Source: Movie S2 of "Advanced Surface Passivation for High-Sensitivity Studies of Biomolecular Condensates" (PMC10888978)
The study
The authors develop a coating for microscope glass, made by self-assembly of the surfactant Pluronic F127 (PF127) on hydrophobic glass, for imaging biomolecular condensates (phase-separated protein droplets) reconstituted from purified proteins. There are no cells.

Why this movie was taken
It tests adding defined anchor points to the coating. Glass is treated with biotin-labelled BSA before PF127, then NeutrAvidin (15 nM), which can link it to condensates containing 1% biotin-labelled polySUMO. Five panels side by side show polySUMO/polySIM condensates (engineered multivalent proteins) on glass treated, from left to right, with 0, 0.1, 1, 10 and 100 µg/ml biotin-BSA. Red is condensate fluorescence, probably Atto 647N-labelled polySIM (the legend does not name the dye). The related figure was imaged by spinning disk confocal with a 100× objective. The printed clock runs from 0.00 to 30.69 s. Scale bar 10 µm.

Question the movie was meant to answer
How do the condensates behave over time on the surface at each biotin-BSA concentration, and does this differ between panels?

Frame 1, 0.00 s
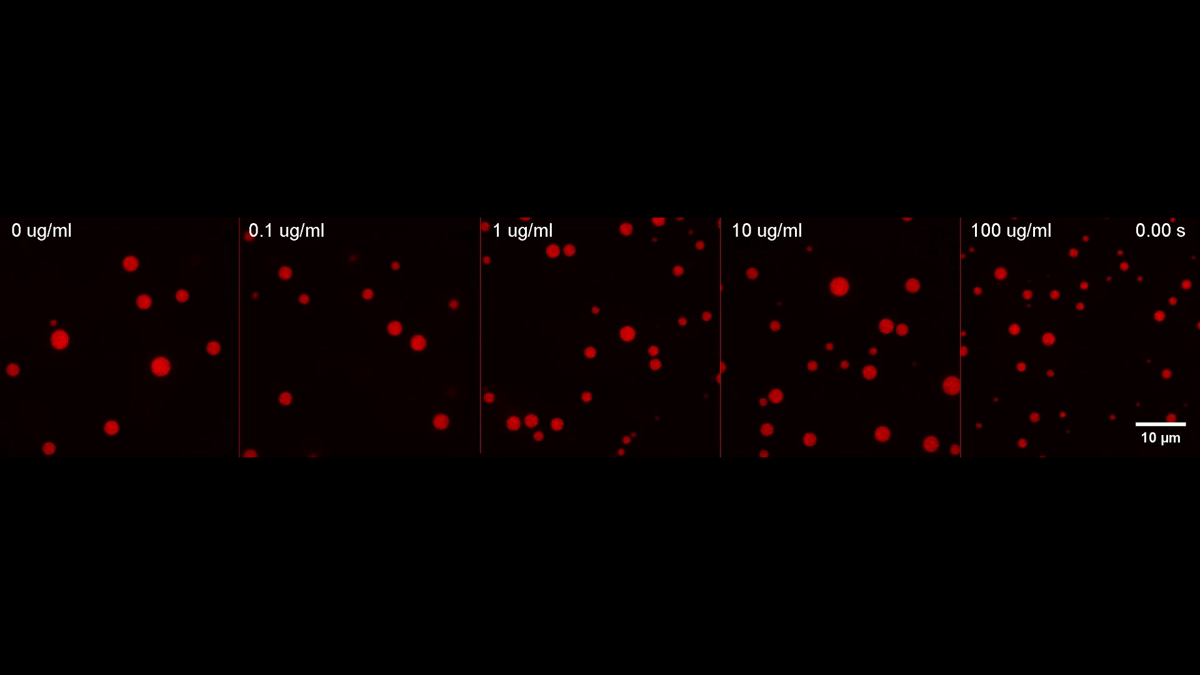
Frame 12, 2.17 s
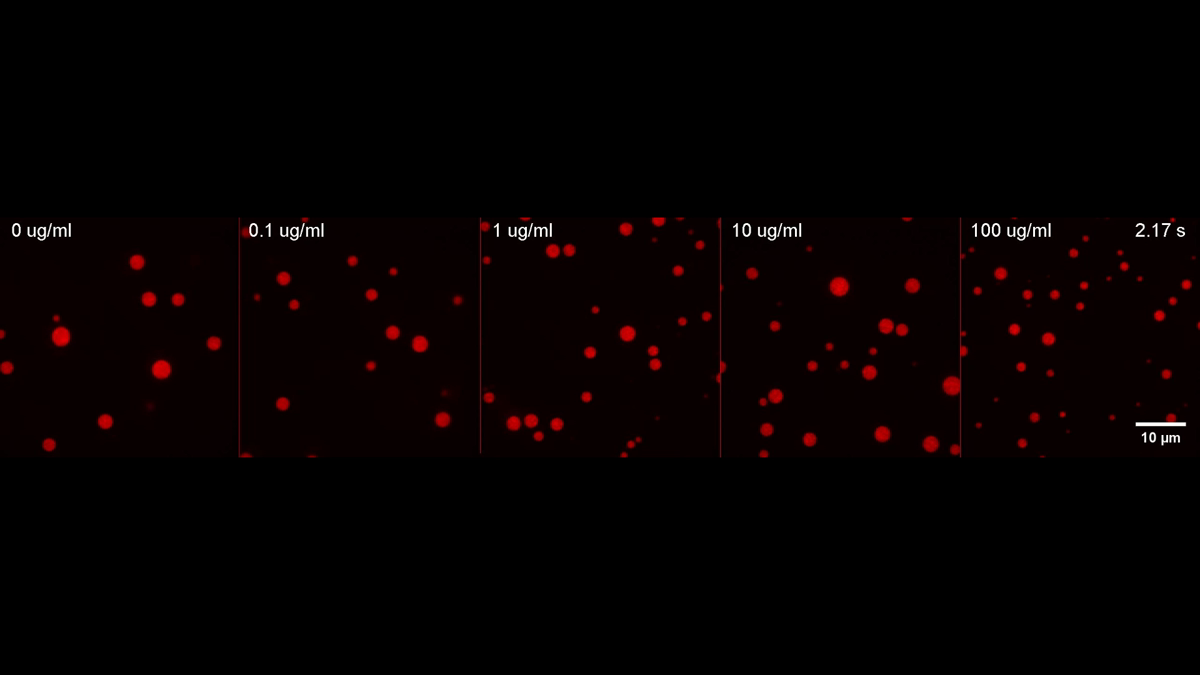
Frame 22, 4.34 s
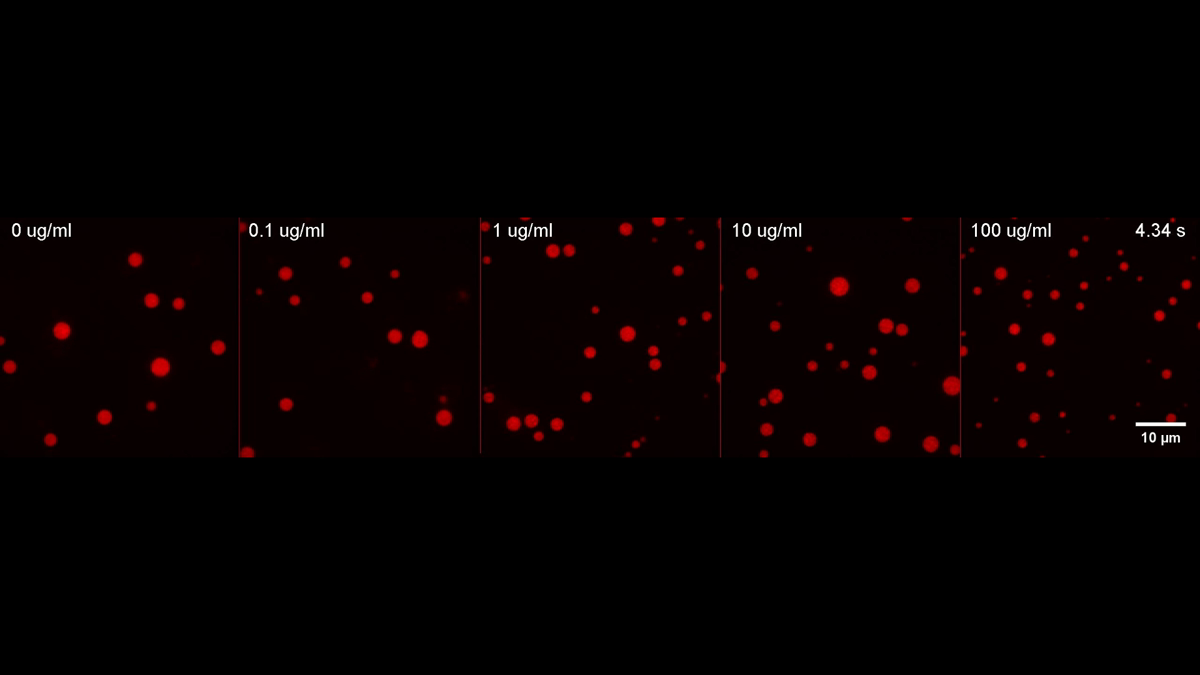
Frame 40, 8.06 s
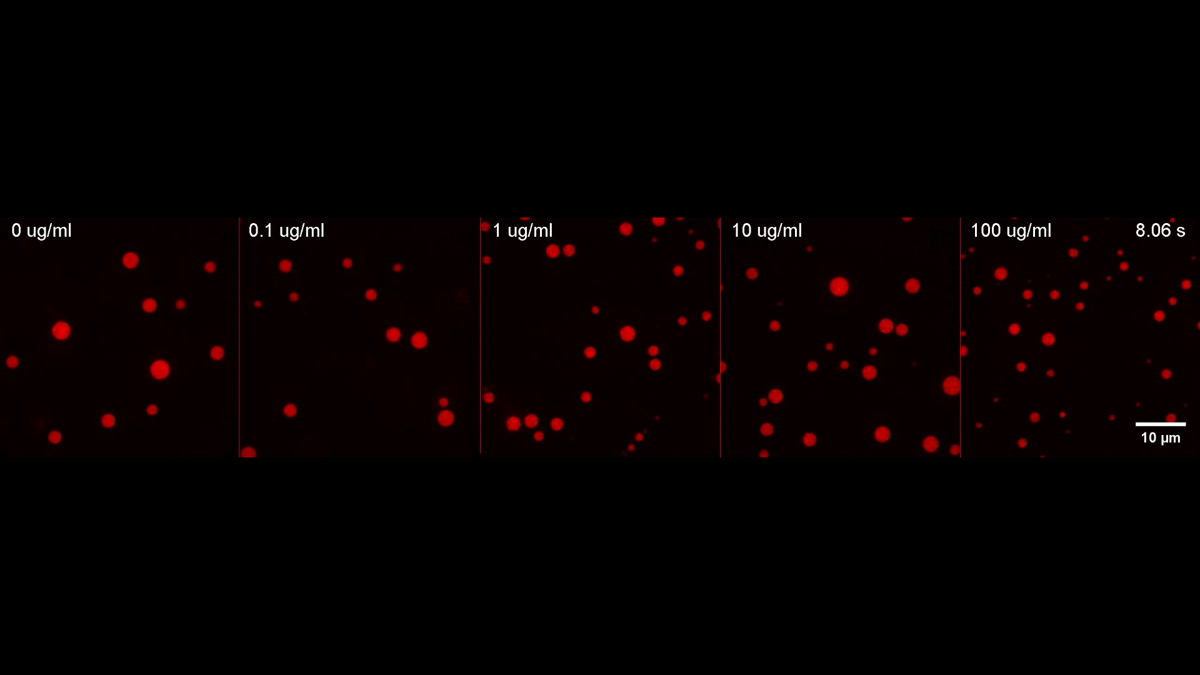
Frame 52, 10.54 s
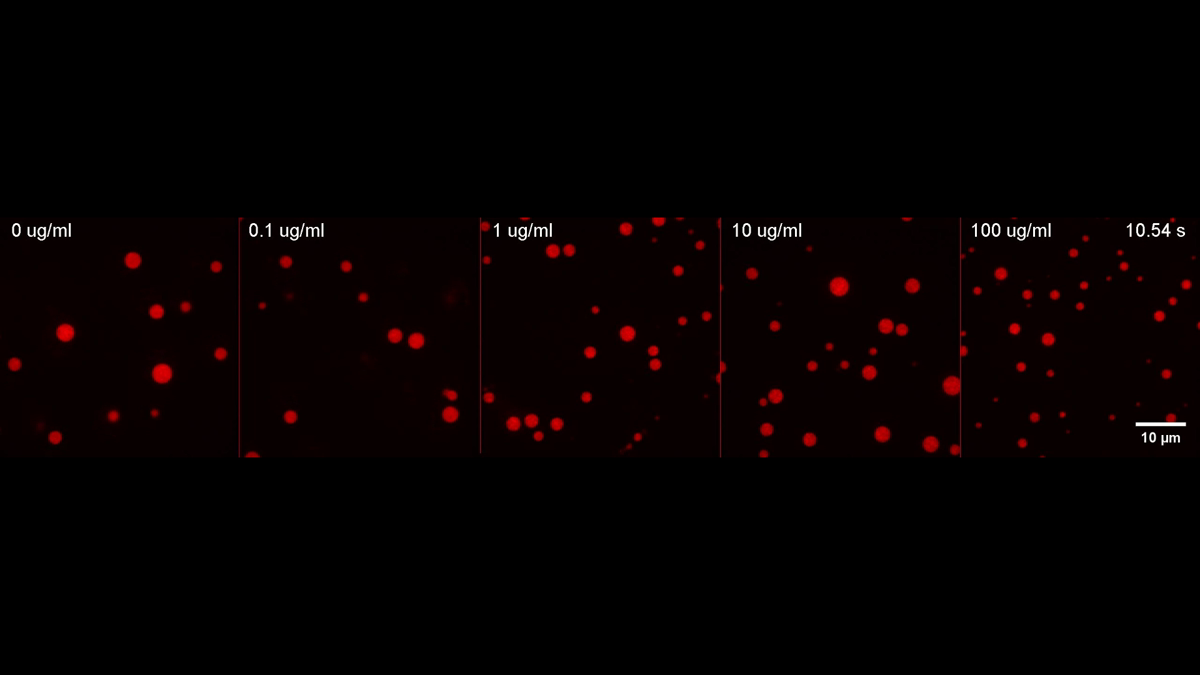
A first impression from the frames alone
A flexible string of small condensates swings and bends as a unit among immobilized droplets. Frames: a row of small droplets keeps near-constant spacing while shifting 1–1.6 µm, bends, leaves and re-enters focus, and around 23–24 s a larger member appears joined to smaller beads by a thin curved line. Isolated droplets of similar size in the same panel are fixed. Established: simple liquid threads break into drops by surface tension, so a lasting beaded thread needs a solid core or elastic material. Inference: it could be condensates strung on a fibre or contaminant, a NeutrAvidin-crosslinked protein aggregate, or a gelled polySUMO/polySIM strand, probably anchored at one or a few points. The background does not mention such a structure.

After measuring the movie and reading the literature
One flexible chain of droplets among pinned ones
In one of five film panels, on glass where the other protein droplets sit still, a single row of at least six droplets sways, bends and drifts in and out of focus as one linked object, and what links it is unknown.

What links this object was not tested and cannot be from this movie: that needs a second channel for fibres, a z-stack, and chain counts with and without NeutrAvidin. What is seen is one chain, in one of five panels.

The movie asks how well biotin anchors hold protein condensates. In the 1 ug/ml panel, four of four droplets fitted as controls stay within about 0.02 um, and the variation map shows one obvious mover. It is a row of at least six beads near the bottom edge that shifts by up to 3 um, turns, bends and passes in and out of focus through the film.

The beads move together. In images where both could be fitted, the large bead keeps 1.73 +/- 0.03 um (31 images) and 2.61 +/- 0.04 um (25 images) to two neighbours, with step correlations of 0.9 or more. Three neighbouring pairs in the free panels give correlations of 0.20-0.43. The angle at the large bead ranges from 151 to 191 degrees, so the row is flexible. The spacing is not perfect: three of nine images from frames 112-123 give 3.05-3.31 um, and one later pair in the cruder tracking correlated at only 0.14. These may be fitting errors, but I cannot prove it.

The first reader's 'thin curved line' is a row of tiny beads, and between beads A and C the signal equals a control. So no labelled thread is seen. Yet the reader's idea of a core survives. All four spacings I measured exceed the contact distance estimated from bead widths, by about 0.35 to 1.3 um, while the same estimate fits a touching pair at 0.1 ug/ml (1.65 against 1.68 um). I therefore put an unlabelled flexible connector at about 0.5 and direct sticking of droplets at about 0.35. The single stuck pair shows that two droplets can stay together unfused for about 7 s; it does not show why.

Fig. 4C of the paper plots an unlabelled coloured trace at this place, while the text says condensates were 'completely arrested'. The chain is one exception, and small mobile droplets at 10 ug/ml are another kind. Neither challenges the method.

The nearest paper I opened links oil droplets into flexible chains with biotin-streptavidin. What would be new is only that a protein-condensate sample contained one such chain, of unknown cause. A contaminant fibre would make it ordinary.

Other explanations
(1) Droplets adhering directly without fusing, about 0.35. FOR: one pair at 0.1 ug/ml moves and turns together at its contact distance, 1.65 +/- 0.05 um (10 fitted images of frames 84-118; only images with two resolved peaks could be fitted); an intermediate bead D lies between A and C in late frames. AGAINST: 4 of 4 chain spacings exceed estimated contact, and the A-C gap is nearly dark in early frames (minimum 2-15 vs background 8). Small or out-of-plane beads could fill gaps. Any glue (released NeutrAvidin bridging biotin-polySUMO, or arrested fusion) is untested. (2) Gelled, labelled polySUMO/polySIM strand, about 0.1. AGAINST: no excess signal between A and C. (3) Independent neighbours, below 0.02. Three close pairs in the free panels have step correlation 0.20-0.43 and spacing SD 0.45-0.65 um; a fourth 'pair' at 1.03 um (0.47) is probably one droplet tracked twice. (4) Drift, splicing or compression, below 0.01 as cause of the motion: fixed droplets in the panel do not move. Faint patches left behind the chain are probably compression ghosts (inference). (5) Flow: not tested; pinned droplets would not show it.

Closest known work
PMC11162426 (opened, passages): emulsion droplets joined by biotin-streptavidin into flexible, freely jointed chains. Same: flexible chains of unfused droplets. Differs: designed, surfactant/lipid-coated oil droplets whose links are known. What is left as new: one chance chain in a protein-condensate preparation, with its link unknown. PMC11788481 (opened, passages): simulations of condensates arrested before fusion; no chains. PMC11145189 (opened, passages): published version of the source; smaller droplets on anchors attributed to reduced coalescence. Abstracts only: PMC9106579 and PMC13308056, condensates adhering to or bundling filaments, relevant to the fibre reading.

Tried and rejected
Continuous thread: sought and not found. Peak tracking of saturated droplets gave false motion of 0.1-0.2 um, so fits were used. Micrometre values in a check are void (wrong scale bar). First doublet fit caught a neighbouring large droplet; redone in a check. 0 ug/ml pair: spacing 3.03 +/- 0.22 um, not stuck. Tethering: A's MSD rises to 2.8 um2 at 9.9 s without a clear plateau, against 2.4 and 3.8 for free droplets, so an anchored end is not shown. The chain is not the only mobile object on anchored glass: small droplets also move at 10 ug/ml. My first version favoured direct adhesion; the four spacing measurements went against it, so I lowered it. A check used a wrong folder name.

